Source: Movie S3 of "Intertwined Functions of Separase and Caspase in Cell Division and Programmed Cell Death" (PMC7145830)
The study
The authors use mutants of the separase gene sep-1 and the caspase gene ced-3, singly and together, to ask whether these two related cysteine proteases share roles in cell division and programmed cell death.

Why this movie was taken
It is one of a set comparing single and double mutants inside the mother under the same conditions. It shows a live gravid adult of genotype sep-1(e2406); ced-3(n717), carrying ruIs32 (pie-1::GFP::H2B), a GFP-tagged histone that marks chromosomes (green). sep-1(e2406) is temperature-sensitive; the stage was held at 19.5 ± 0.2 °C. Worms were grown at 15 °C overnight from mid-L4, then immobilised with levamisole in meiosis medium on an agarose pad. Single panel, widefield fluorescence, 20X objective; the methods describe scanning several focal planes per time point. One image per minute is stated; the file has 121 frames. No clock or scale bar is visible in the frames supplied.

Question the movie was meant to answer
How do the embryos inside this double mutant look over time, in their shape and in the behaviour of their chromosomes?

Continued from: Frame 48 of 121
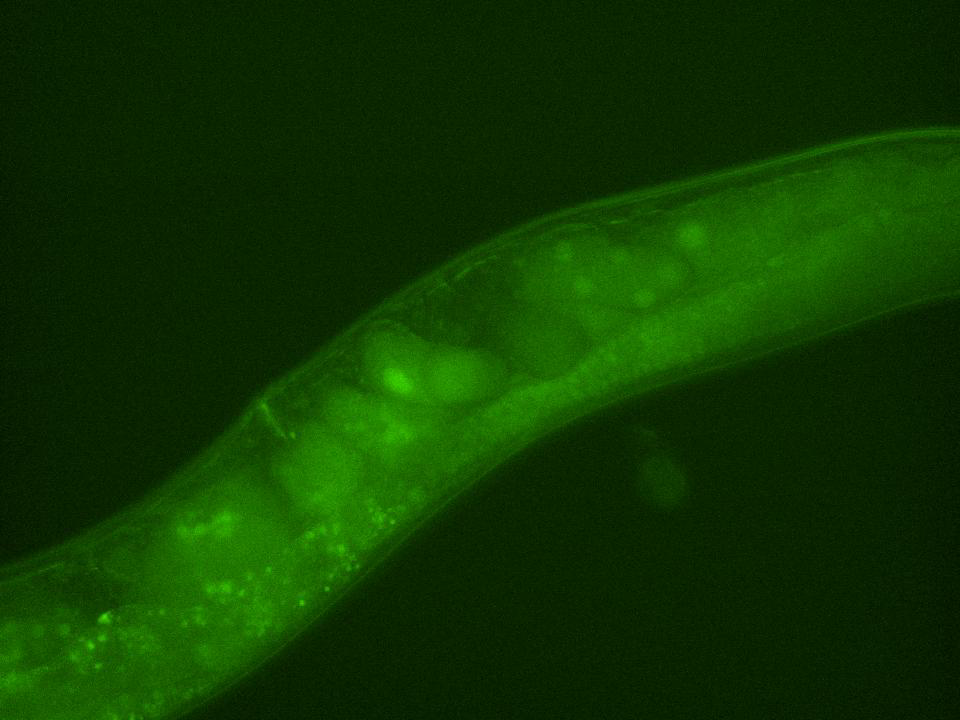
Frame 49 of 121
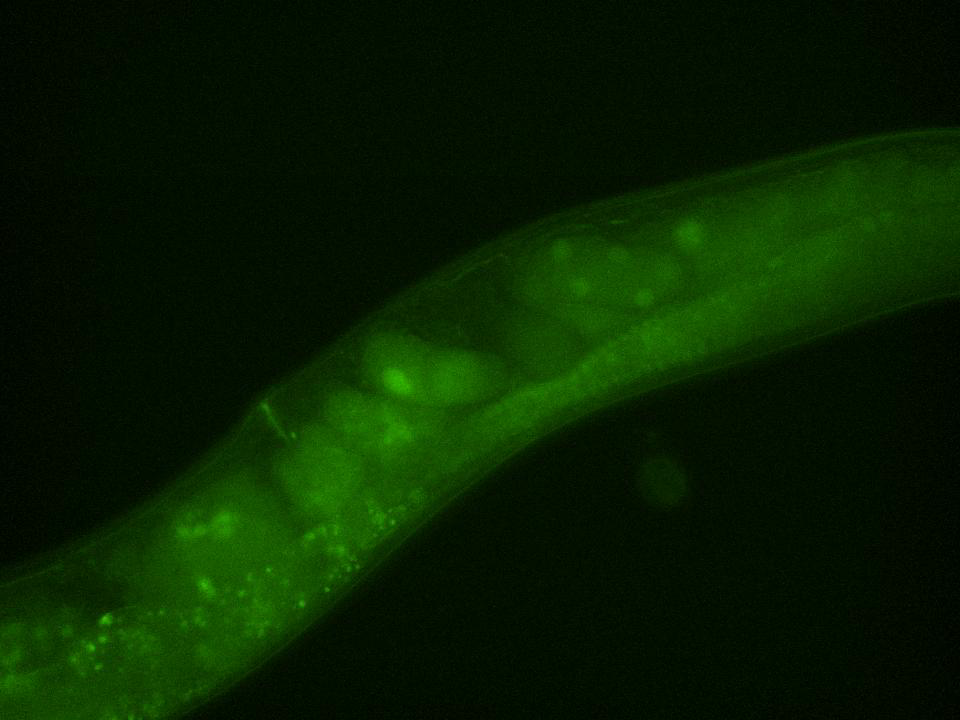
The elongated embryo still holds its second groove without visibly closing it. The rounded lobe facing the oocytes remains set off by a dim band, and the GFP::H2B mass stays whole on the vulva-facing side, perhaps slightly rounder. The outer notch looks shallower than a minute ago, which could be the start of another regression like the one after the first lobe. However, the body wall and neighbouring embryos soften too, so refocusing explains it equally well. The lobe still shows no discrete chromatin of its own, so if the groove did close here, it would probably pinch off an anucleate piece.

In the embryo near the oocytes, the rounded GFP::H2B nuclei keep their shapes and positions, consistent with interphase after the second division. The slight overall dimming includes the background, so it does not indicate histone loss. Neither the oocyte nucleus nor the embryos around the vulva visibly advance.

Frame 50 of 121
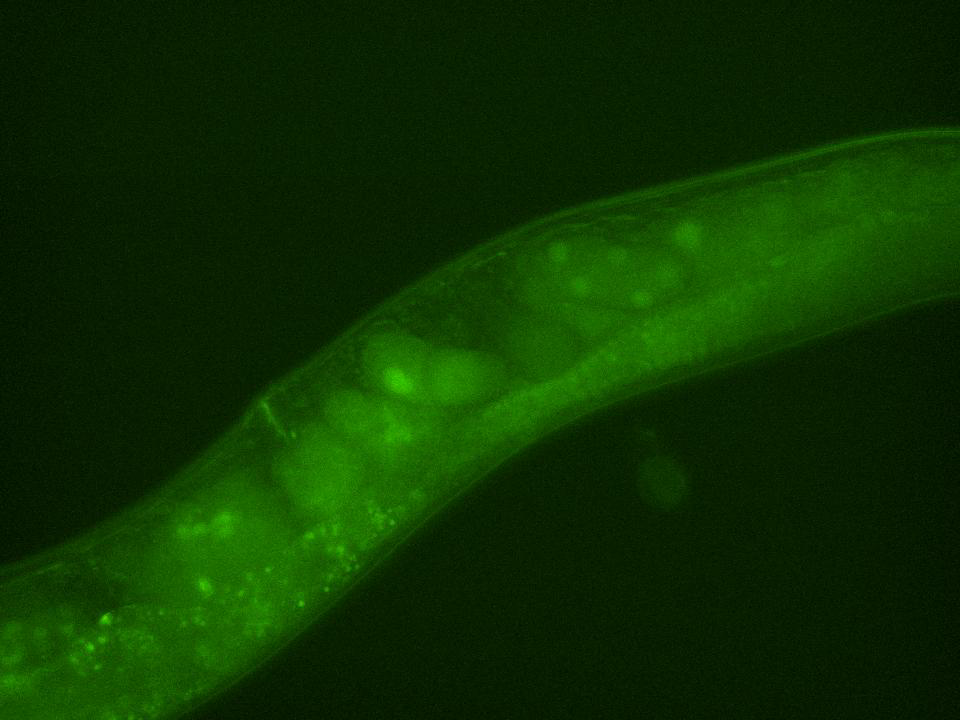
The elongated embryo keeps its second groove, and the regression suspected a minute ago now looks more like a focus effect. The outer notch is distinct again and the dim band between the two halves is easier to follow, while the body wall sharpens in the same frame, so the groove need not have deepened. It has now outlasted the first one, which blurred away within minutes. Perhaps the actomyosin cortex is holding its contraction, or membrane has nearly closed between the halves, though continuity out of this plane cannot be excluded. The GFP::H2B stays in one compact, smooth mass on the vulva-facing side; the oocyte-facing half has only diffuse signal, probably unincorporated histone in the cytoplasm.

In the embryo near the oocytes, four sharp, rounded nuclei hold their places, as in interphase, along with the fainter, broad patch toward the oocyte, which keeps its position and is probably a nucleus out of focus. No new mitosis is visible, and the oocyte nucleus stays round.

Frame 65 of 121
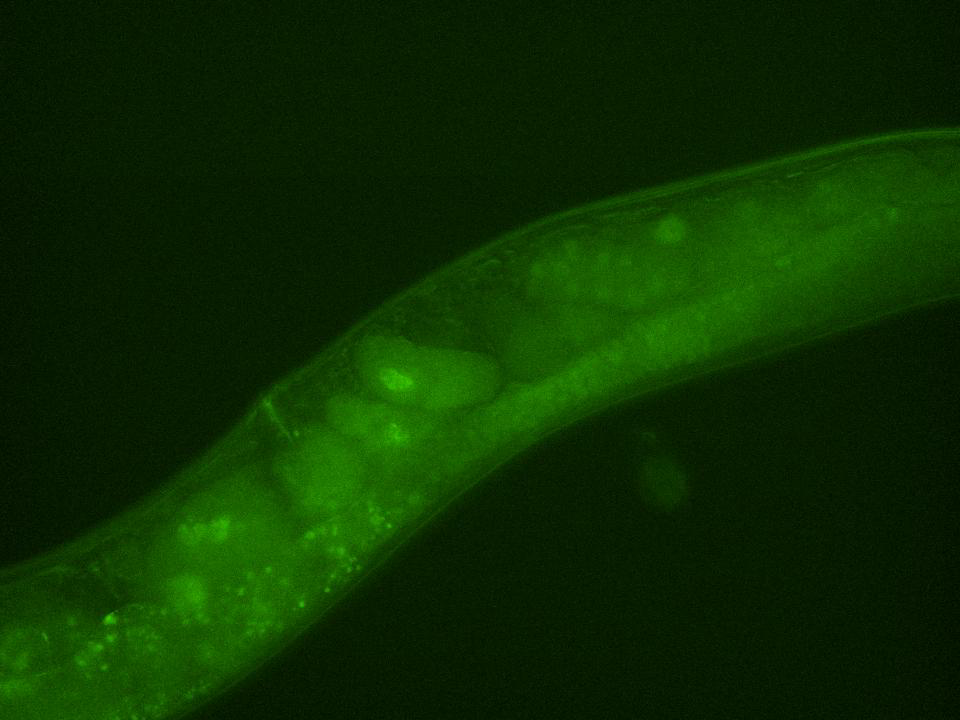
The embryo near the oocytes is completing a third, staggered round of chromosome separation. About five minutes in, a vulva-facing nucleus forms a metaphase bar, with two more compact figures beside it. Two minutes later all three part into close pairs, while another nucleus forms its bar at ten minutes and splits by twelve. At least nine small nuclei now seem present. The interval since the last anaphase is about 22 minutes, so the cycle runs steadily. Nuclei sharing cytoplasm usually divide together, so this stagger favours separate cells and therefore successful cytokinesis.

The elongated embryo's second groove relaxes: the dim band fades to a trace by about fourteen minutes, although a shallow notch stays in the outer margin. Its GFP::H2B stays in one body, now coarser, perhaps because an unseparated chromosome set is recondensing. The irregular lump in the embryo beneath it also sharpens into small, bright clumps.

Beyond the vulva, a compact spot gives way to a broad, round nucleus, possibly decondensing. Farther on, a multinucleate embryo shows a metaphase bar, so other embryos can reach metaphase too.

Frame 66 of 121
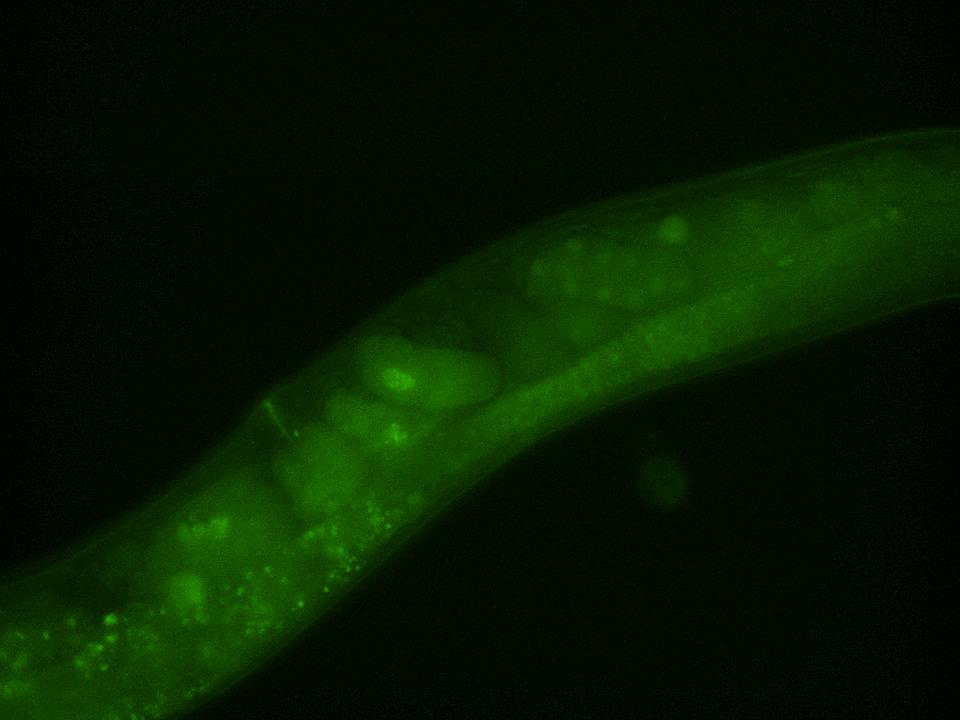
The elongated embryo keeps a shallow notch in its outer margin, which now stands out more clearly beside a rounded, vulva-facing lobe. This is probably what remains of the second groove rather than a new attempt, because the indentation never left the margin and has only drifted slightly toward the vulva. The coarse GFP::H2B mass lies at the base of the notch and remains a single body, as expected of condensing chromosomes that have not separated. The body wall fades in the same frame, so a deeper plane also changes how sharp the notch looks.

In the embryo near the oocytes, at least nine small nuclei appear rounder and more distinct, fitting a return to interphase after the third divisions, although refocusing contributes. A body pressed beneath it has a diffuse round patch, perhaps an out-of-focus nucleus, distinct from the rounded body nearer the elongated embryo, which still shows none. Chromatin in the embryos around the vulva does not visibly separate.

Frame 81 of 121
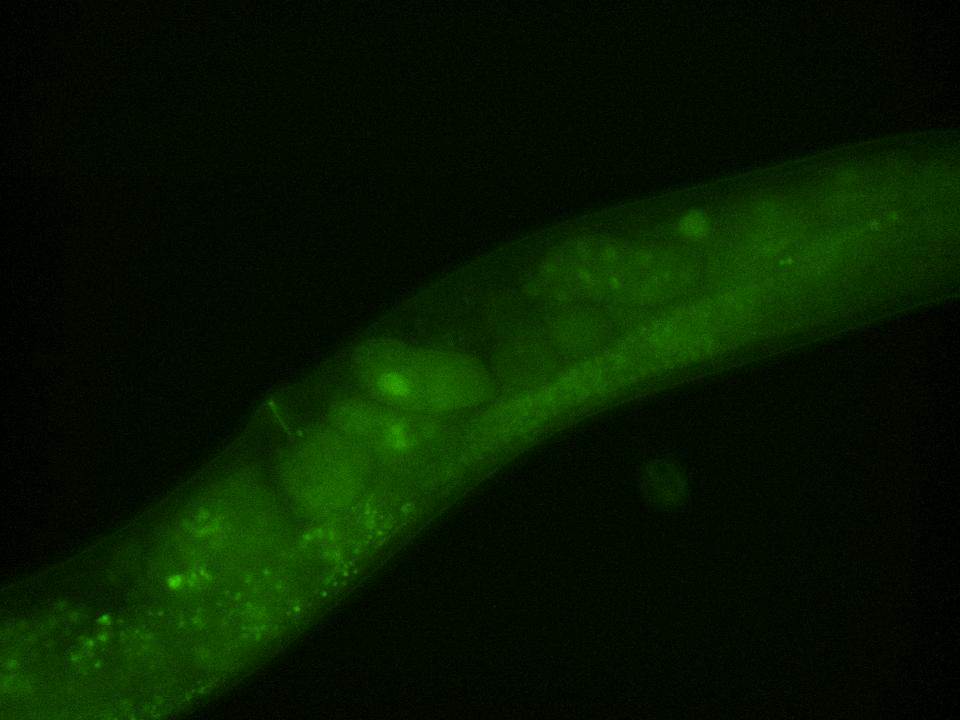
The embryo near the oocytes is entering a fourth round of mitosis, while the elongated embryo goes back to interphase with its chromatin still in one mass. In the first, round GFP::H2B nuclei persist for about ten minutes; then a short bar forms near the oocyte-facing end, and two minutes later more bars and compact spots appear among nuclei that are still round. This stagger supports separate cells.

In the elongated embryo, the coarse chromatin becomes smooth and rounded within about ten minutes, probably decondensing inside a re-formed nucleus: a condensation cycle without separation. Its notch stays shallow, while a faint band across the embryo becomes visible again.

Beyond the vulva, outcomes differ. The nearer chromatin cluster thins into bright threads within a few minutes, then thickens back into joined lumps without parting. The broad nucleus beside it turns lumpy, then strings out into uneven, bright clumps, also without a clean pair. In the multinucleate embryo farther on, however, metaphase bars split into two moving sets within the first few minutes, so separase function suffices there. The oocyte nucleus stays round.

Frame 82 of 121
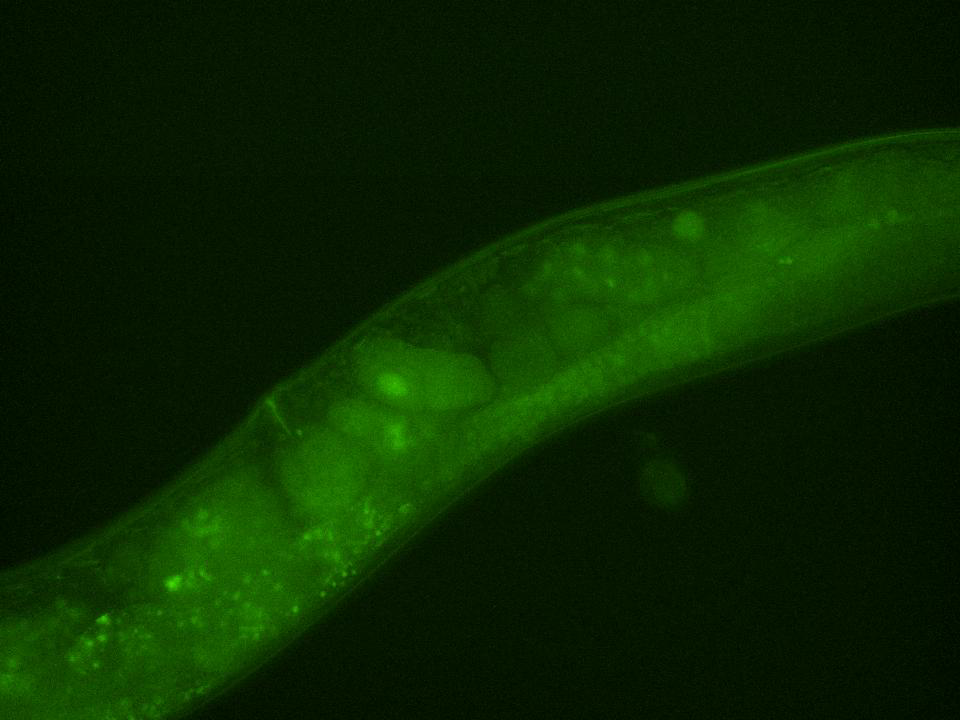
No cell visibly divides over this minute. In the embryo near the oocytes, one GFP::H2B figure shortens from a bar to a small compact spot while a neighbouring one softens and the surrounding nuclei remain broader. That mixture still fits a staggered fourth mitosis, and the shortening could be a plate on the point of parting, but no spot has parted into a pair, so anaphase is not shown. Refocusing contributes, because the body wall sharpens in the same frame.

The elongated embryo keeps its chromatin in one smooth, compact, oval body, consistent with an interphase nucleus holding an unseparated chromosome set. Its vulva-facing lobe looks dimmer and its outer margin flatter, but the new plane may simply miss the lobe's fullest part. The embryo beneath it, toward the vulva, likewise retains an irregular chromatin lump without separation. The oocyte nucleus stays round, so maturation has not visibly begun.

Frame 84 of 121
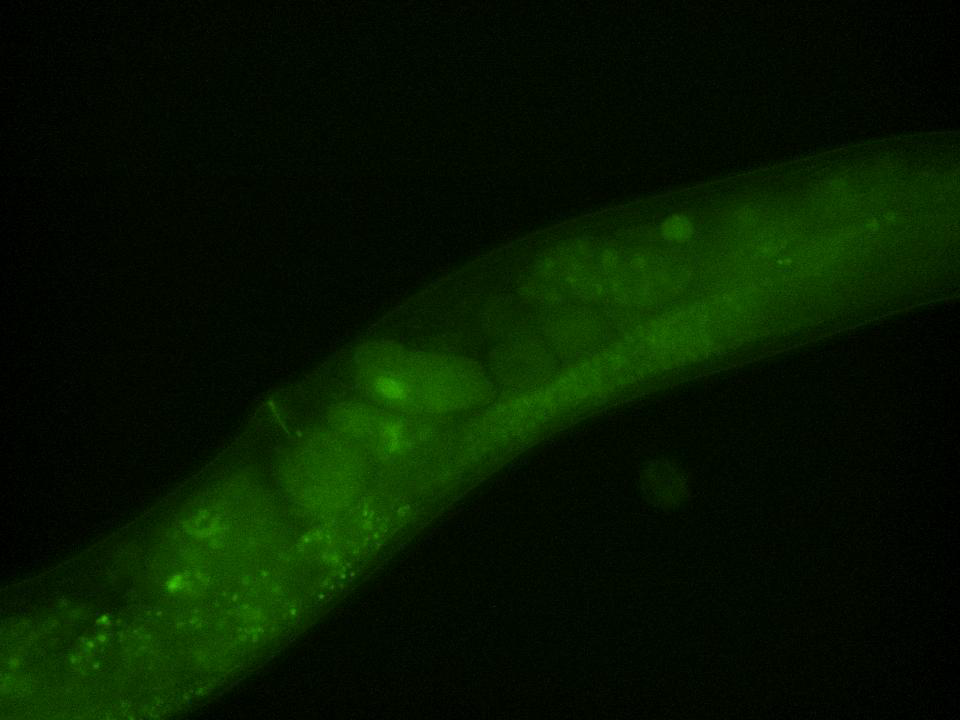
The embryo near the oocytes carries out anaphase in its fourth round of mitosis. The brightest compact figure splits within the first minute into two small GFP::H2B sets, which stand clearly apart by the second, while neighbouring nuclei stay broad and round. Residual SEP-1 therefore still releases cohesin in this cell, and its neighbours are at other stages, as expected of separate cells.

The elongated embryo keeps its vulva-facing lobe, so the flattening seen two minutes ago was probably a focus effect: a clear notch and a rounded lobe return as the body wall blurs. GFP::H2B remains in one smooth oval mass at the base of the lobe, as expected if the chromosomes stay together in an interphase-like nucleus. The lobe itself shows no discrete chromatin.

The irregular chromatin lump beneath the elongated embryo stays joined, and the round oocyte nucleus shows no clear progress.

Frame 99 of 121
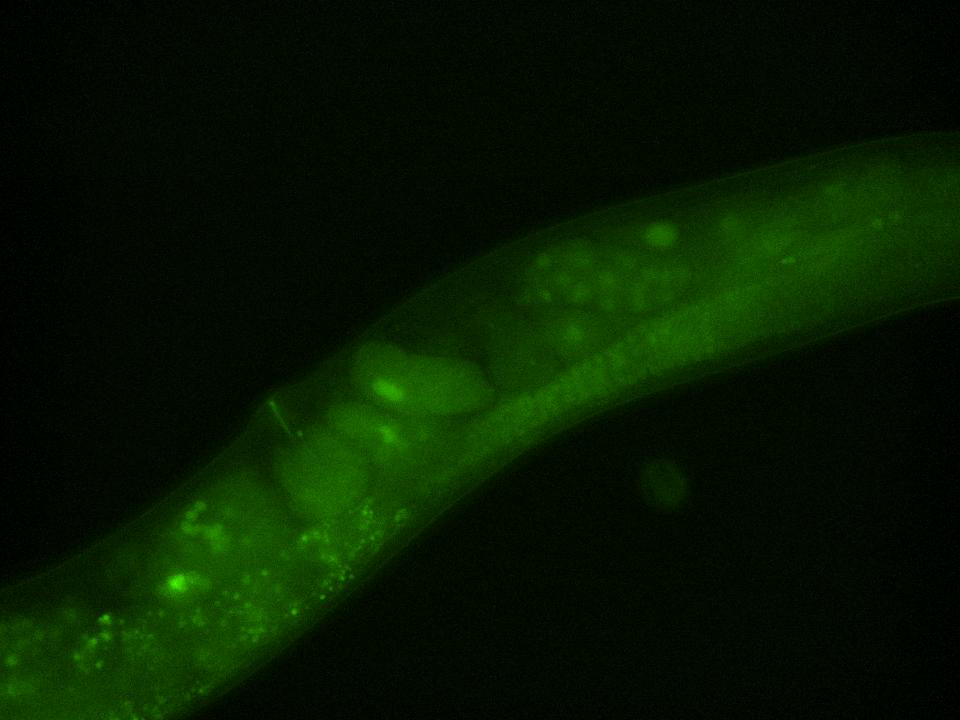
The embryo near the oocytes completes more of its fourth, staggered round of mitosis. Two thin, bright bars form within three minutes, part together into two close pairs at five, and move apart as other nuclei round up. A later cell forms its own bar near the vulva-facing end at about thirteen minutes. At least fifteen nuclei now seem present, implying that residual SEP-1 still supports repeated chromosome separation here. A body beneath this embryo gains a diffuse nucleus with a bright centre; the rounded body next to it shows only a brief, faint spot.

The elongated embryo keeps one chromatin mass, now a narrower, slanted oval. Its texture stays smooth, so this could be a nucleus turning or being squeezed rather than condensing. Its lobe and notch persist, as a stable bleb or stalled groove would.

Beyond the vulva, the curled chromatin opens into a chain of rounded lumps that remain joined. Incompletely separated chromosomes re-forming a lobed nucleus could explain this, though overlapping nuclei could look alike. The oocyte nucleus shifts slightly toward the embryos and becomes oval, without visible breakdown.

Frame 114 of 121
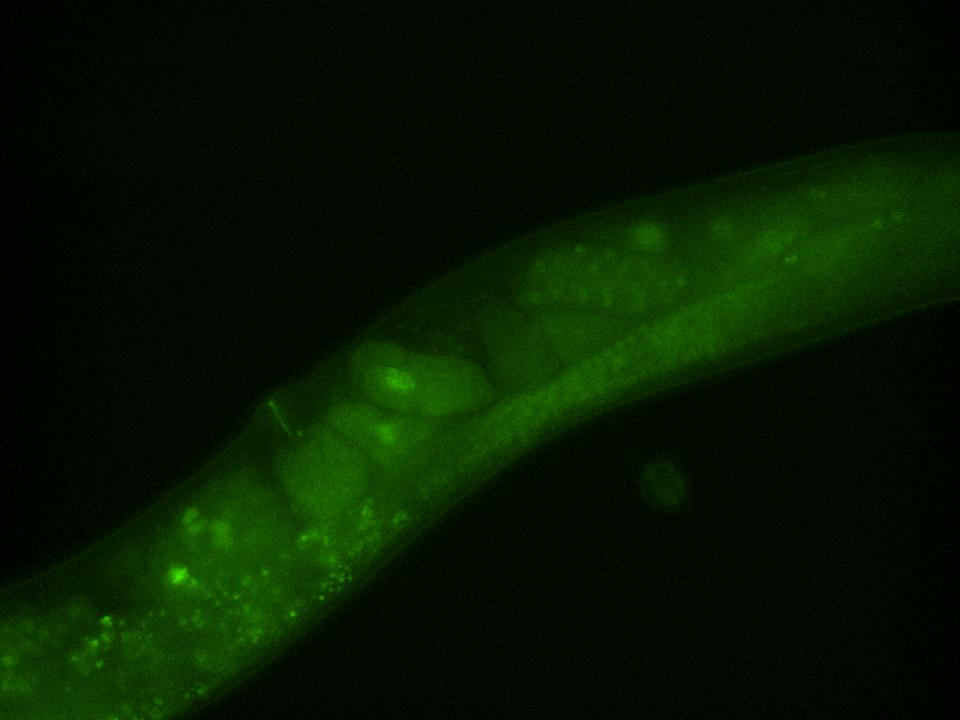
The elongated embryo is probably heading into another mitosis with its chromosomes still together. Its GFP::H2B mass stays a smooth oval for about eight minutes, then turns broad and grainy, with bright strands and dots by the end, as expected when an enlarged chromosome set recondenses. Similar coarse texture appeared about 50 minutes ago, and about 50 minutes before that, so this cell cycle seems to keep running, though at less than half the pace of its dividing neighbour. The lobe and notch persist without closing.

The embryo near the oocytes keeps rounded nuclei for about eleven minutes; then bars and small compact spots appear at its oocyte-facing end and along its outer margin. This looks like the start of a fifth staggered mitosis. Beneath it, a seam separates two neighbouring bodies, and the one that showed a nucleus loses it from view.

Beyond the vulva, the joined lumps consolidate into two groups without clear segregation, while the bright chromatin below becomes spiky, then compact, possibly condensing. Two linked masses would fit incomplete separation, but overlap could mimic this.

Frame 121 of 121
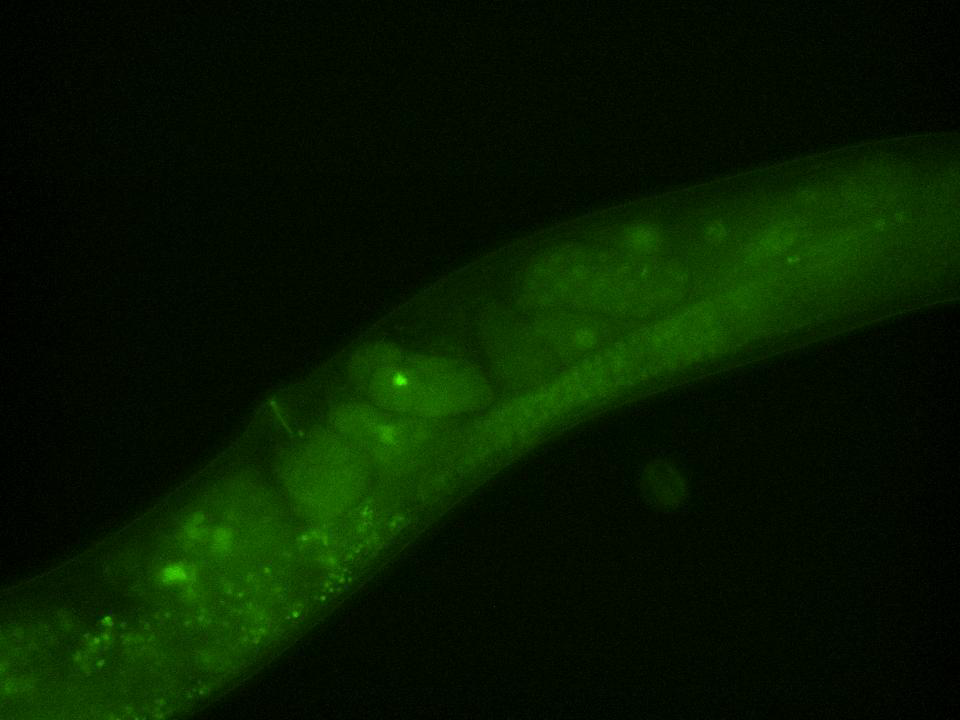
The elongated embryo has entered mitosis, confirming the recondensation suspected at frame 114. Its grainy GFP::H2B strands stay spread for about two minutes, thin out, then gather within the next two into one small, intensely bright body, a fraction of its earlier area. Nuclear-envelope breakdown followed by chromosome congression would explain this collapse, which is too large and lasting for refocusing alone. The body remains single for its last three minutes, with no second set moving away. That is too short to prove a failed anaphase, since the movie ends here. The lobe stands out more sharply without gaining chromatin, so no cytokinesis is completed.

In the embryo near the oocytes, small compact spots give way at about two minutes to more numerous, closely set ones, probably fifth-round anaphases, and a fresh metaphase bar forms in the last two frames. The body beneath it regains a round nucleus. Beyond the vulva, the two chromatin groups hold their places and the bright mass below broadens without parting. Chromosome separation therefore succeeds repeatedly in some embryos but is never seen in the elongated one.

